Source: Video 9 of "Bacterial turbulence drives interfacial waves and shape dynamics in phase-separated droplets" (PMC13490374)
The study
The authors enclose dense suspensions of motile E. coli BW25113 in dextran-rich droplets surrounded by a PEG-rich liquid, and test how bacterial motion affects the droplet interface. Two bacterial volume fractions are used, about 21% (low) and 34% (high); other samples have no bacteria.

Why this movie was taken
It is cited in the section on droplets that have settled on the chamber bottom. Spinning-disk confocal imaging; grey is most likely fluorescein-dextran, marking the dextran-rich phase. Top panel: 3D view with x, y, z axes. Bottom panel: x-y view with a green outline, probably the droplet's edge at the substrate (contact line), though no label says so. Scale bar 10 µm, but drawn at different lengths in the first and last frames, so the file seems to join separate clips, probably of different bacterial densities (unlabelled). A clock in seconds is printed (1.04 s in the first frame, 31.25 s in the last); it may restart between clips.

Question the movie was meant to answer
How do the droplet's shape, its outline at the substrate and its position behave over time, and does this differ between clips?

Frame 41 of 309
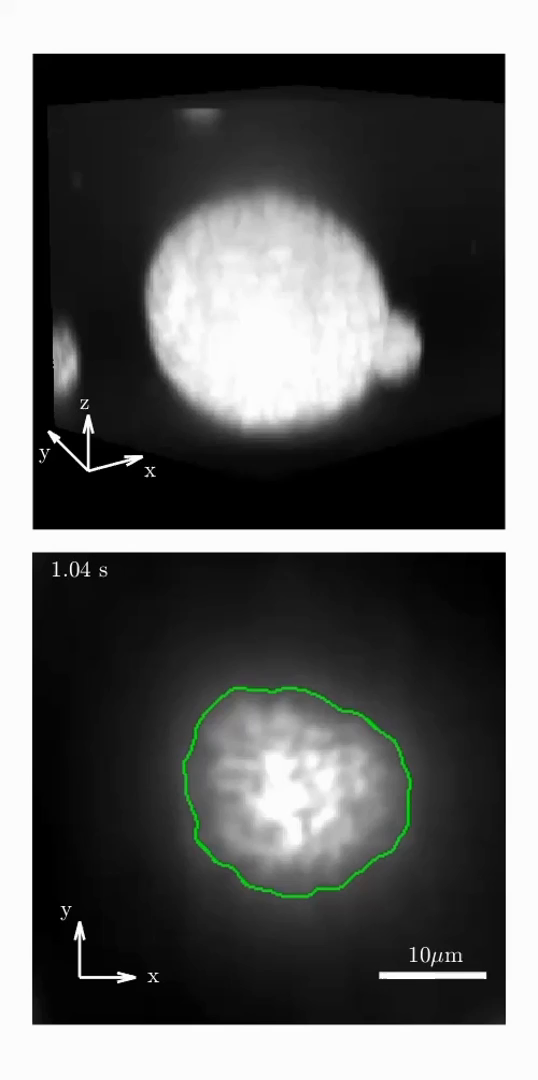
The system is a drop of dextran-rich liquid surrounded by PEG-rich liquid and settled on the chamber floor; the opening title introduces it as the low-bacterial-density case, presumably about 21% E. coli by volume. Each bacterium drives itself forward with rotating flagella, and cells that reach the drop's edge push on the interface. In other PEG–dextran mixtures the interfacial tension is only about 1–100 µN/m [PMC6465328], and a swimming E. coli exerts roughly half a piconewton [PMC9407364], so near the low end of that range a few cells could compete with tension over a micrometre. The experiment probes whether this pushing reshapes the drop, makes its footprint on the substrate fluctuate, or moves it.

For now, tension seems to hold the overall shape: the drop is nearly spherical and rests on a footprint about 21 µm across. Its dextran signal is mottled, with dim gaps roughly the size of bacteria among brighter patches, as expected if densely packed cells exclude the labelled polymer; the cells themselves are not labelled. The footprint's outline is slightly lopsided and gently scalloped. That could reflect cells pushing locally, uneven adhesion to the glass, or noise in tracing a blurred edge. A smaller dextran-rich drop appears to touch its flank without having merged, though it may only overlap in this view. One frame cannot show whether the bacteria are swimming.

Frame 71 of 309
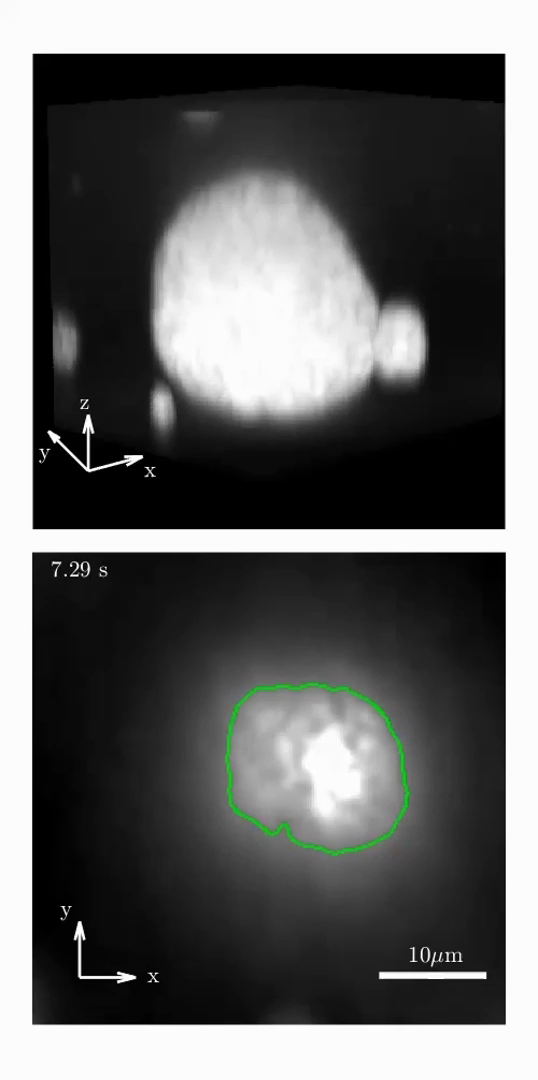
The bacteria are probably driving the interface away from its minimum-energy shape, because the drop takes a new shape about every second without settling into a round one, as a resting drop would. It goes from nearly round to a tall, leaning egg, then squat and shouldered, then angular with a small point on one flank, and finally tapered toward the top. The gaps in the dextran rearrange just as quickly, which fits cells swimming and stirring the interior. Groups of aligned cells pushing together could raise such broad bulges; thermal motion alone would probably be too weak, though a cell-free control is needed.

The footprint shrinks from about 21 to 16–17 µm across, mainly by retreating on one side while the opposite edge barely moves, so its centre shifts by about 3 µm. The drop may be peeling partly off the glass there, with the far side still attached. The neighbouring small drop still has not merged.

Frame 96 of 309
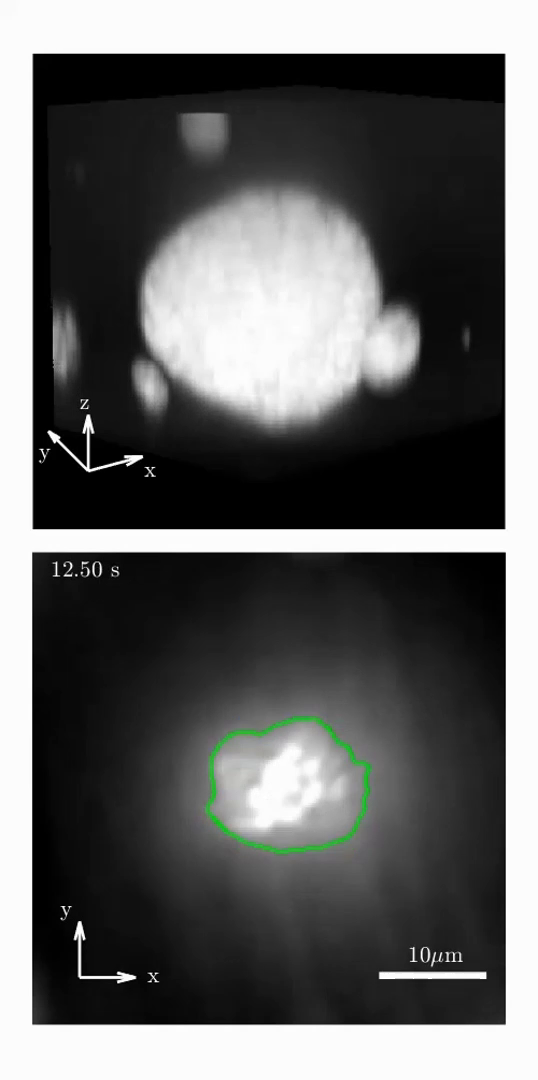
The activity keeps the drop out of equilibrium without pushing it steadily in one direction. The drop leans one way, squats, rises into a tall egg leaning the other way, then slumps into a broad form with a tapered underside, each within about a second. Such quick reversals suggest that groups of bacteria push together only briefly before turning or reorienting. At one point the gaps in the dextran near the glass form roughly parallel streaks, which could be aligned cells, though these remain unlabelled.

The footprint shifts one way, then back, ending about 3 µm from where it began and reduced to roughly 15 by 13 µm. Both sides of the footprint now move together, so the earlier idea of a still-attached far edge no longer holds: the contact line is probably weakly pinned, letting the drop slide or roll. The small neighbour is also reshaped but stays separate, so close apposition alone has not caused fusion.

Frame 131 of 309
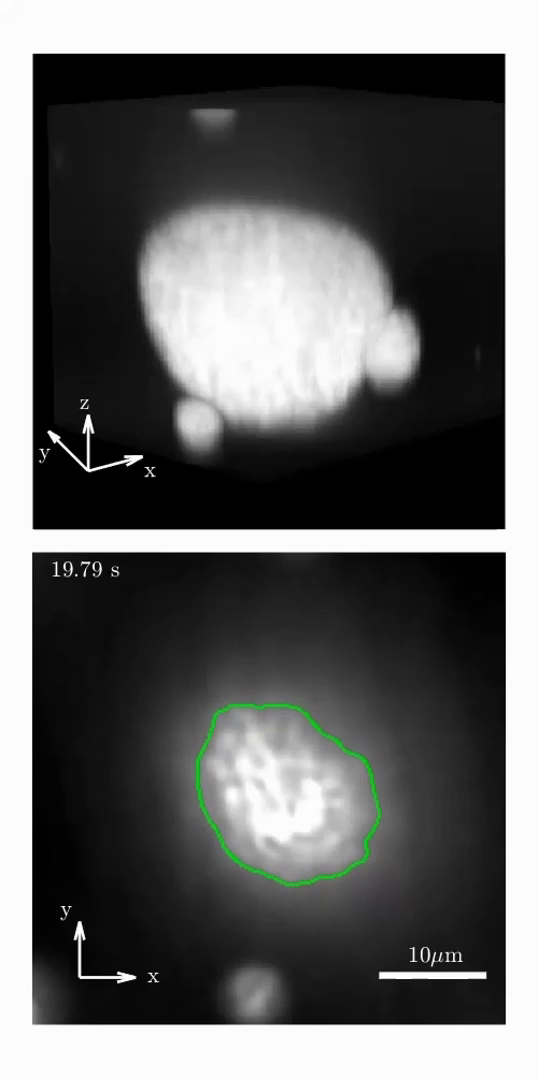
The drop regains much of its lost footprint, so the earlier shrinkage was a reversible fluctuation rather than steady detachment. From about 15 by 13 µm, the footprint widens over 4 s to roughly 20 by 18 µm, then loses about a fifth of that area. Meanwhile the tapered underside becomes a broader base by 15.63 s; the 3D view simply repeats at 16.67 s, so the drop's shape at its widest footprint is not shown. Bacteria pushing the lower interface outward could spread it. Alternatively, the base may simply bulge through the imaged plane without new wetting.

The footprint's long axis then swings by about a right angle within 2 s, while its centre stays within about 1.5 µm. Bright dextran streaks partly follow the elongation, closer after the turn than before it, hinting that aligned cells stretch the drop along their shared axis until they reorient. The earlier sideways drift does not continue, so the motion looks more like wandering than travel.

Above, the drop changes from rounded to a broad, slanted, overhanging form. A second small drop beside its base moves in beneath its flank, and neither neighbour visibly fuses.

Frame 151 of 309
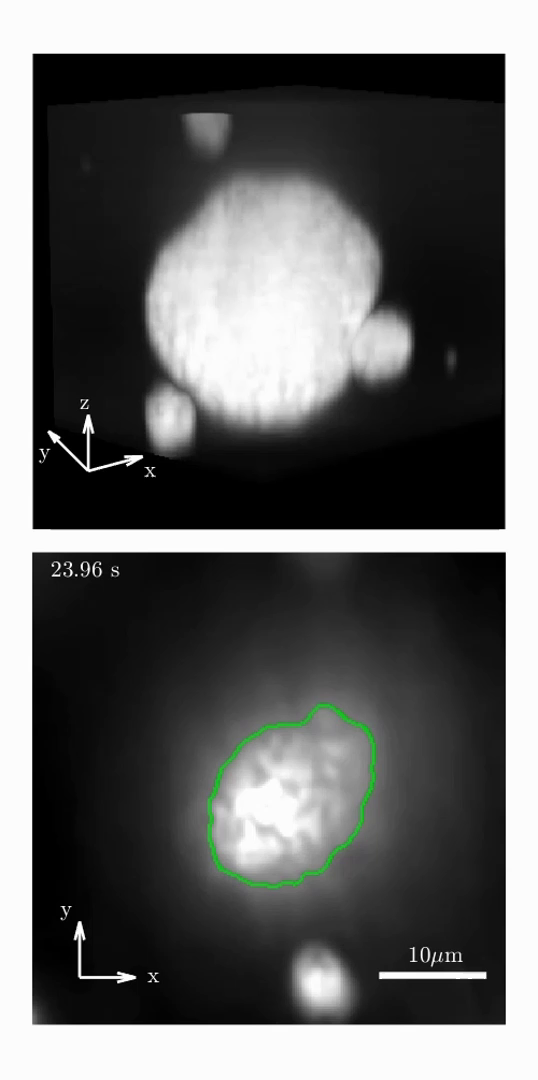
The drop keeps changing shape at a nearly constant projected size, which suggests that the bacteria redistribute a nearly fixed volume as they push. It goes from a slanted, overhanging form to rounded, then rises into a tall egg at 22.92 s just as its footprint shrinks, from about 17–18 µm across to 17 by 13 µm within a second. One second later it has slumped, with a flattened shoulder, and the footprint has partly widened again. Height and footprint are not simply traded, however: an earlier tall, leaning form at 2.08 s stood on a wide footprint. As before, some footprint change could be the lower surface moving through the imaged plane.

The footprint's long axis again turns by roughly a right angle, now over 4 s, and a bump about 2 µm wide forms at one end. A few cells might push out such a bump, though tracing error is possible. Its centre stays within about 1 µm, further supporting wandering.

Beside it, a small drop with rod-like gaps, probably bacteria, glides about 6 µm in one direction, possibly self-driven or carried by flow. Another descends from above, probably settling. None visibly fuses with the main drop.

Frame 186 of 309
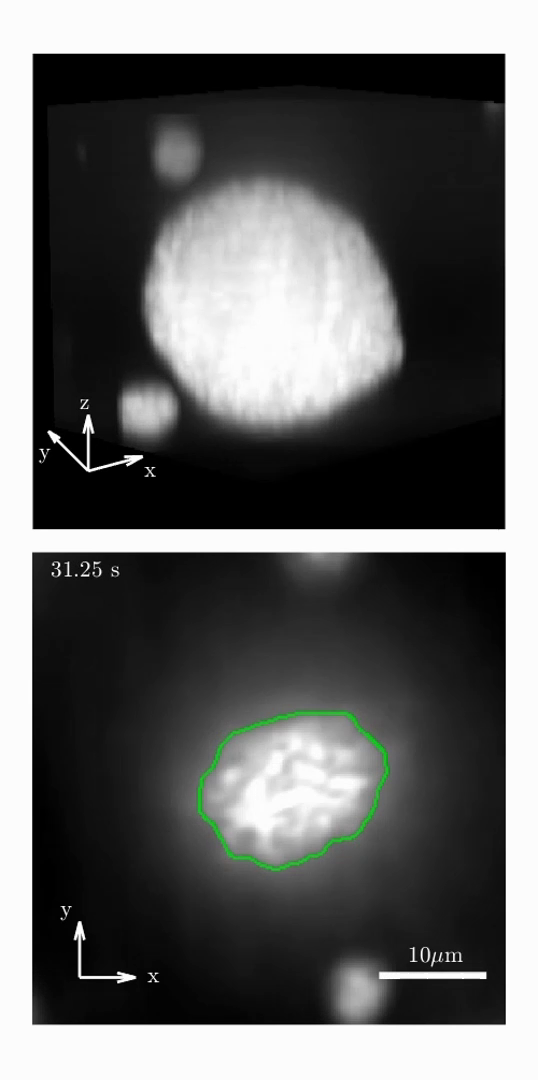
The drop may have absorbed its flank neighbour. The small drop stays distinct for several seconds, looks more sunken into the flank by 28.13 s, still bulges at 30.21 s, and is gone at 31.25 s, replaced by a corner on the main drop. Bacteria pressing the interfaces together could drain the PEG-rich film between them and let tension pull the two into one. The small drop could instead be hidden behind the broadened flank, and its volume is too small for any growth to show.

The main drop keeps fluctuating, from shouldered to rounded to a tapered pear at 27.08 s, then blunt-topped and finally broad. The 3D view at 29.17 s repeats the one before it while the footprint changes, so the two cannot be compared at that moment.

The footprint stays about 14–19 µm across, then turns its long axis sideways in the last few seconds. The dextran streaks turn with it to within about 20°, consistent with reorienting aligned cells. Its centre ends within about 1 µm of its start, so there is still no sustained travel.

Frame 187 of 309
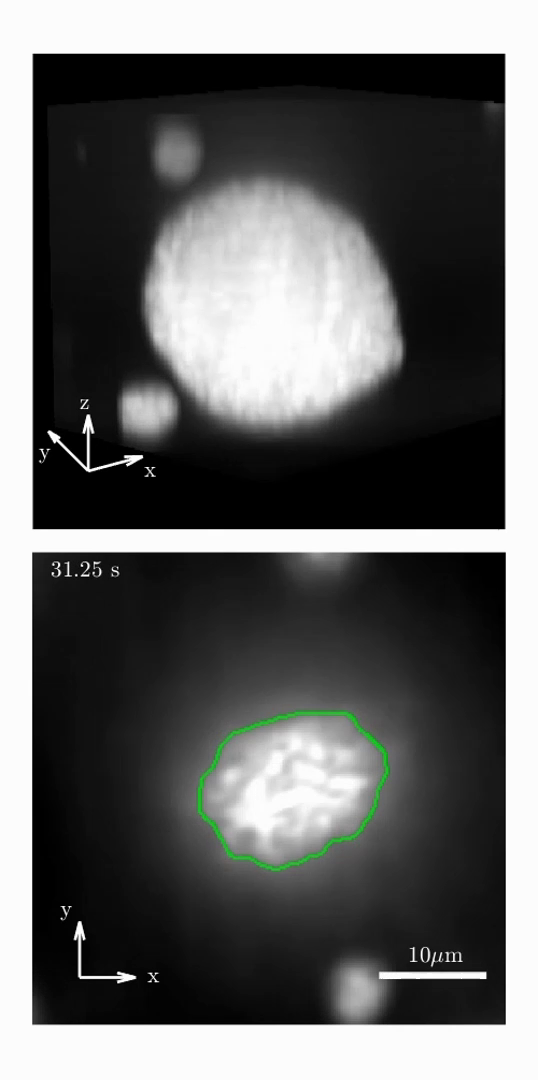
The drop did not visibly change, because the clock still reads 31.25 s and the outline, dextran streaks and neighbouring drops are all the same: this is one recorded moment shown twice. The stillness therefore does not mean that the bacteria have stopped swimming or that tension has regained control. The corner on the drop's flank also gets no further test. If it marks a recent merger, tension should round it off, unless bacteria keep pushing it out, but no time has passed in which to see either.

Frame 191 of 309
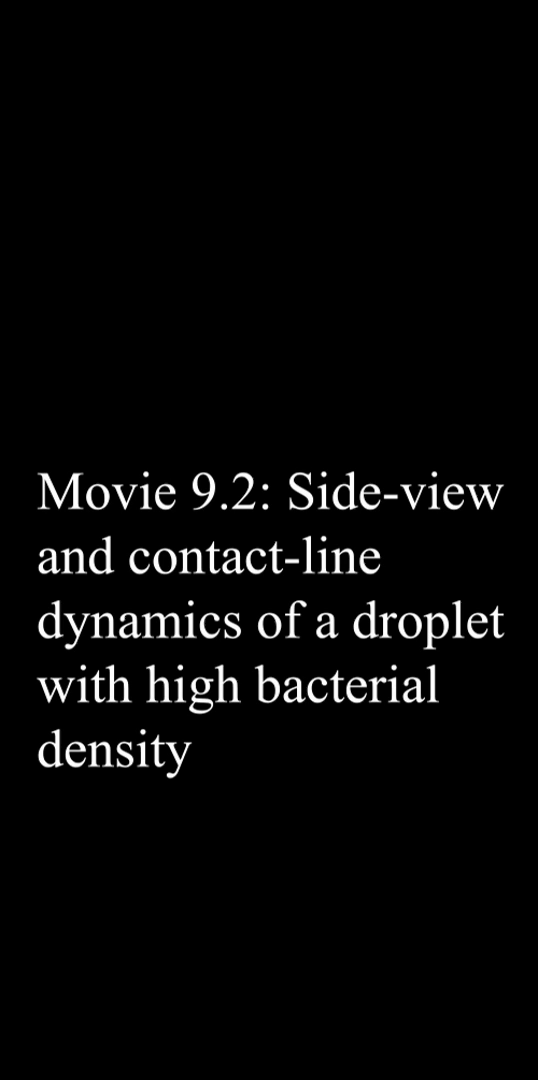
The first drop's record ends here, and the title card says the next shows "a droplet with high bacterial density", presumably the study's 34% suspension. The drop followed so far was introduced as the low-density case, presumably about 21%. Even the sparser bacteria can therefore probably deform a drop within seconds and make its footprint fluctuate without sustained travel. Whether its flank neighbour fused stays unresolved.

The card also names contact-line dynamics, supporting the reading of the outline as the drop's edge on the substrate, though some apparent footprint changes could still be the lower surface bulging through the imaged plane.

More swimmers per volume should push harder on the interface and, if they align, move in larger groups, giving bigger or longer-lasting deformations. Crowding could instead hinder swimming and damp them. Drop size and adhesion may also differ, so two drops alone cannot isolate density.

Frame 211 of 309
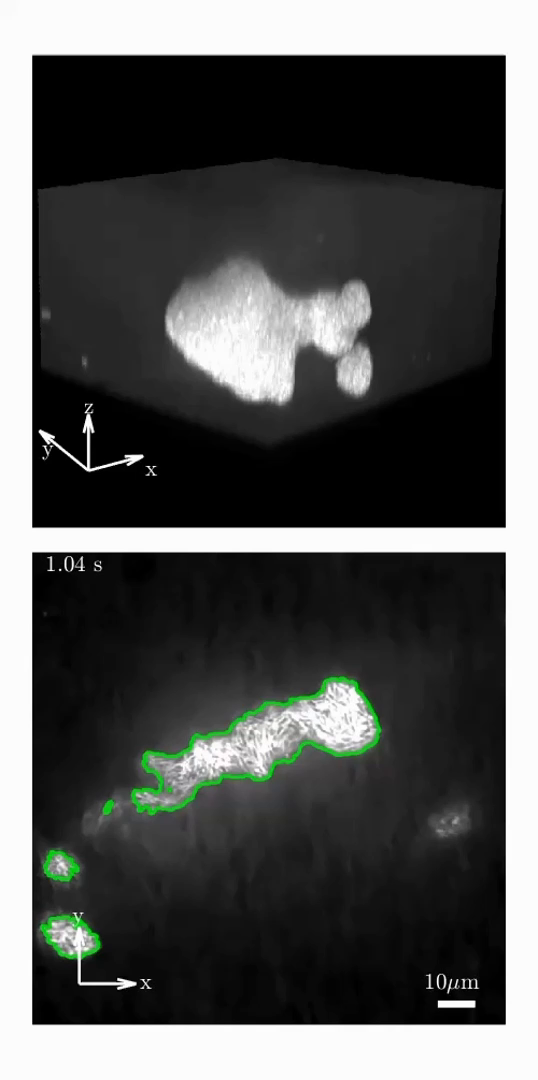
The high-density drop is already far from the rounded shape that tension favours: its body extends through a neck into smaller lobes, and its footprint is a strip about 70 µm long and mostly 10–17 µm wide, against the first drop's compact 14–20 µm patch. Dense groups of swimmers could be drawing out such an arm, but one moment cannot separate that from uneven adhesion to the glass or incomplete merging of several drops.

The dextran now shows crisp, rod-sized streaks packed throughout, consistent with crowded, locally aligned bacteria; their direction varies from patch to patch. The narrower end of the footprint splits into two prongs, with a tiny outlined patch just beyond and two larger patches farther away. These could be fragments shed from a stretched arm, separate drops, or parts joined above the imaged plane. The clock has restarted at 1.04 s, so this drop's motion is still untested, and its larger size complicates comparison by density.

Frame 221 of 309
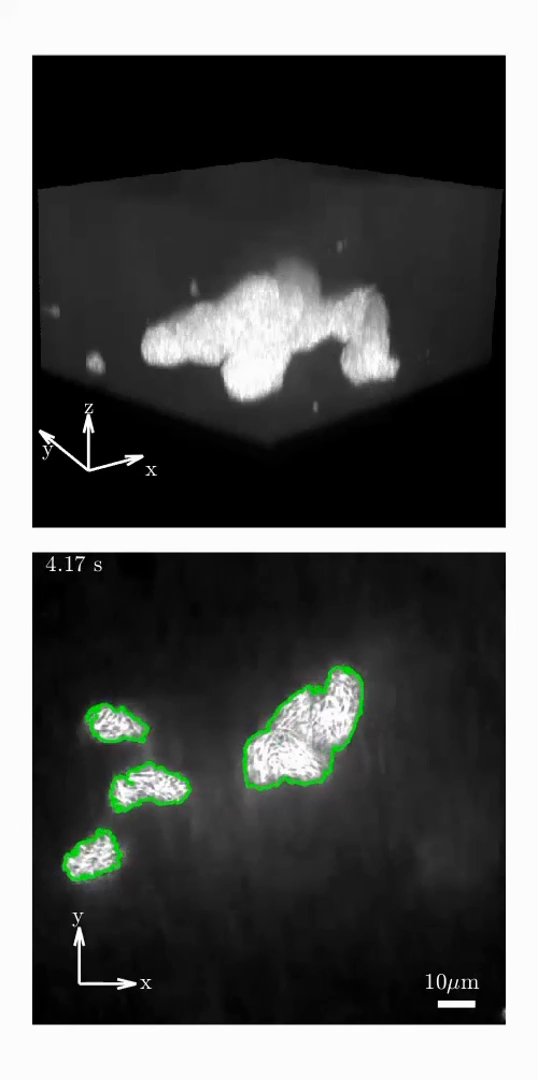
The crowded bacteria probably pull the drop into branching arms, and its footprint breaks apart within 3 s. The strip thins to a neck at 2.08 s and separates by 3.12 s, leaving two tapered tips facing each other; the gap then widens from about 3 to 15 µm. The main patch, which had been ragged with a hole, becomes compact, about 42 by 22 µm. Tension probably retracts the tips, though the bacteria's own motion could help.

The body above remains largely continuous: one arm lengthens sideways, while the lobes opposite, formerly separated, now form a downward-bending leg. The isolated patches may therefore be feet of an arched drop, rather than shed fragments, although matching the two views is uncertain.

Streaks in the main patch form curved bands with a seam between differently oriented regions, consistent with aligned groups pushing different ways. These changes exceed the first drop's, supporting stronger deformation at high density, though size still differs.

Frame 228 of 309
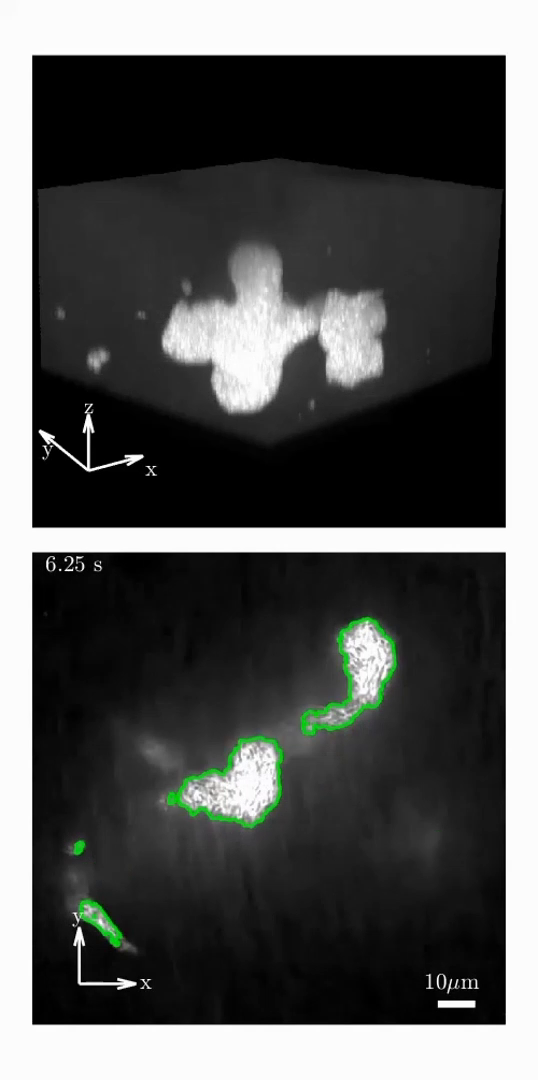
Aligned groups of bacteria are probably stretching this drop along several directions at once, faster than tension can pull it back. The main footprint first lengthens within a second from about 40 to 60 µm, with many dextran streaks in its narrower end running lengthwise, as expected if cells push along their shared axis. By 6.25 s it has parted into a wedge and a hook with a tail only about 4 µm wide.

A faint haze spans the gap of about 7 µm, so the two parts may still be joined just above the imaged plane. The outlying patches shrink from three to a sliver and a speck. Haze near some of the lost contacts favours feet lifting off the glass, but the sliver, about 16 by 6 µm, ends in a thin tail, so the outermost foot may also be drawing out a strand along the glass.

Meanwhile the body pushes up a cone that becomes a blunt pillar, while one side arm shortens and the neck to the opposite lobe thins almost to a point. That lobe may be about to break away, or may already have done so.

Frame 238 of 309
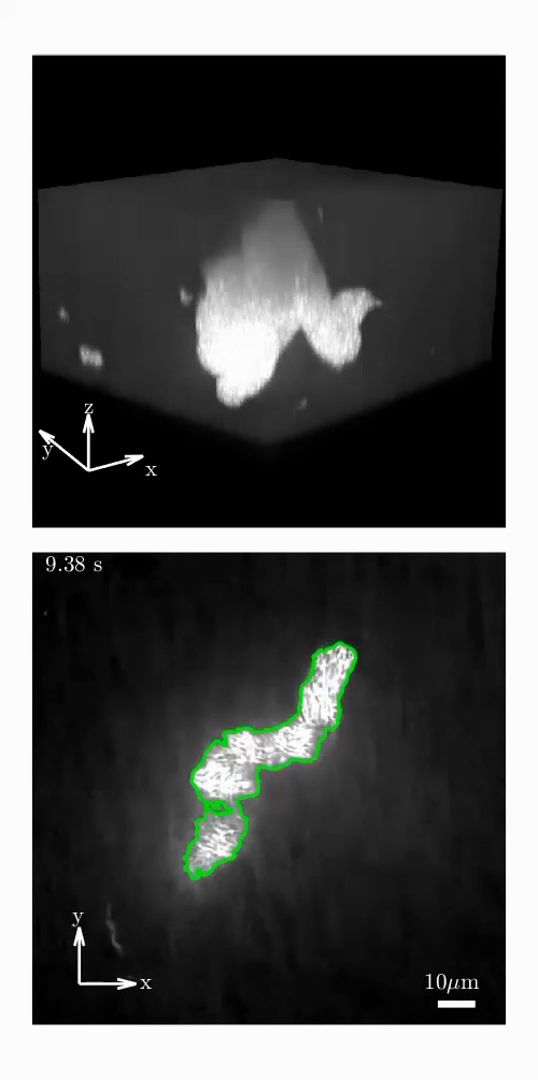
The bacteria keep remodelling one main body, and the lobe that looked ready to break away has not been lost. Its thread-like neck thickens within a second and still bridges the two parts at 9.38 s, suggesting that dextran-rich liquid and cells flow back into it before tension can pinch it off. The blunt pillar sinks to a knob, then a broad, tapered peak rises, so the upward push also reverses within seconds.

On the glass, the gap first widens from about 7 to 21 µm, then narrows to 9 µm and closes, leaving a nearly continuous strip about 77 µm end to end. Since the body above stays joined, this is probably an arch settling back onto the glass rather than fusion of separate drops.

The outermost foot does leave something behind. Where its sliver lay, a filament about 25 µm long and at most a micrometre or two wide appears at 7.29 s; by 9.38 s it is shorter, roughly 15 µm, and clear of the main contacts. The retreating foot probably drew it out, perhaps with a few cells inside.

Dextran streaks run largely along the upper arm but across the lower foot, so cells aligned lengthwise cannot explain every extension.

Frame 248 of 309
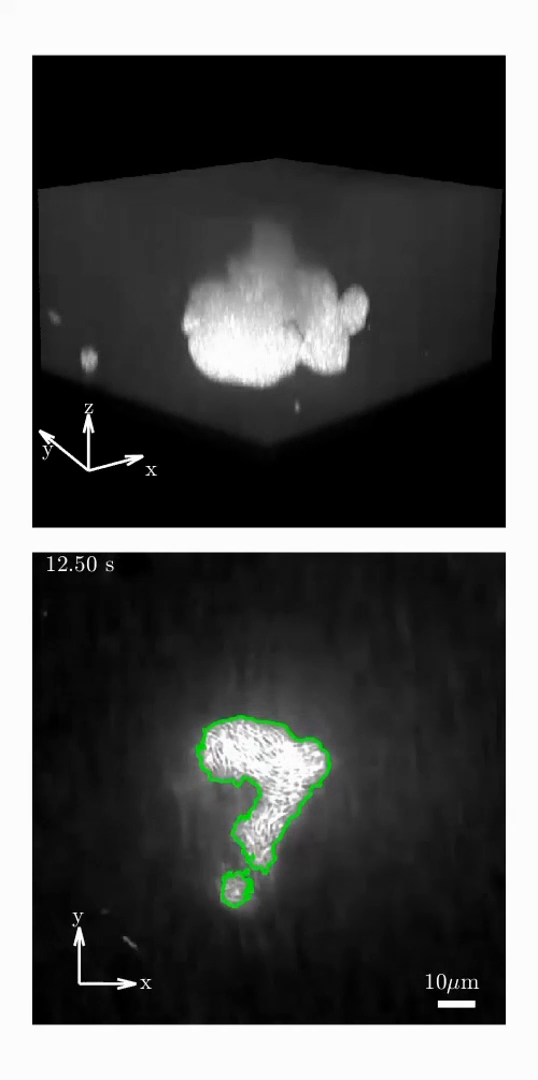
Interfacial tension seems to gain the upper hand briefly, gathering the stretched drop, before the bacteria probably pull it out again. On the glass, the strip's upper arm beads into a knob on a neck only a few micrometres wide at 10.42 s. One second later its tip has receded by roughly 12–15 µm and the centre has filled out to about 28 by 20 µm. The drop does not stay compact: by 12.50 s its footprint is a hook roughly 35 by 40 µm.

The lower stalk thickens from about 4 to 10 µm instead of pinching off, so cells and dextran-rich liquid probably flow into it. Streaks there run mostly lengthwise but curve through the hook, consistent with locally aligned groups. One small contact appears beside the drop and vanishes within a second; another appears beyond the stalk, either a touching foot or a budding fragment.

Above, the tall peak gives way to a squat, multilobed body, and the side lobe's thin tip retracts into a bulb. The lobes end up pressed together around a small gap.

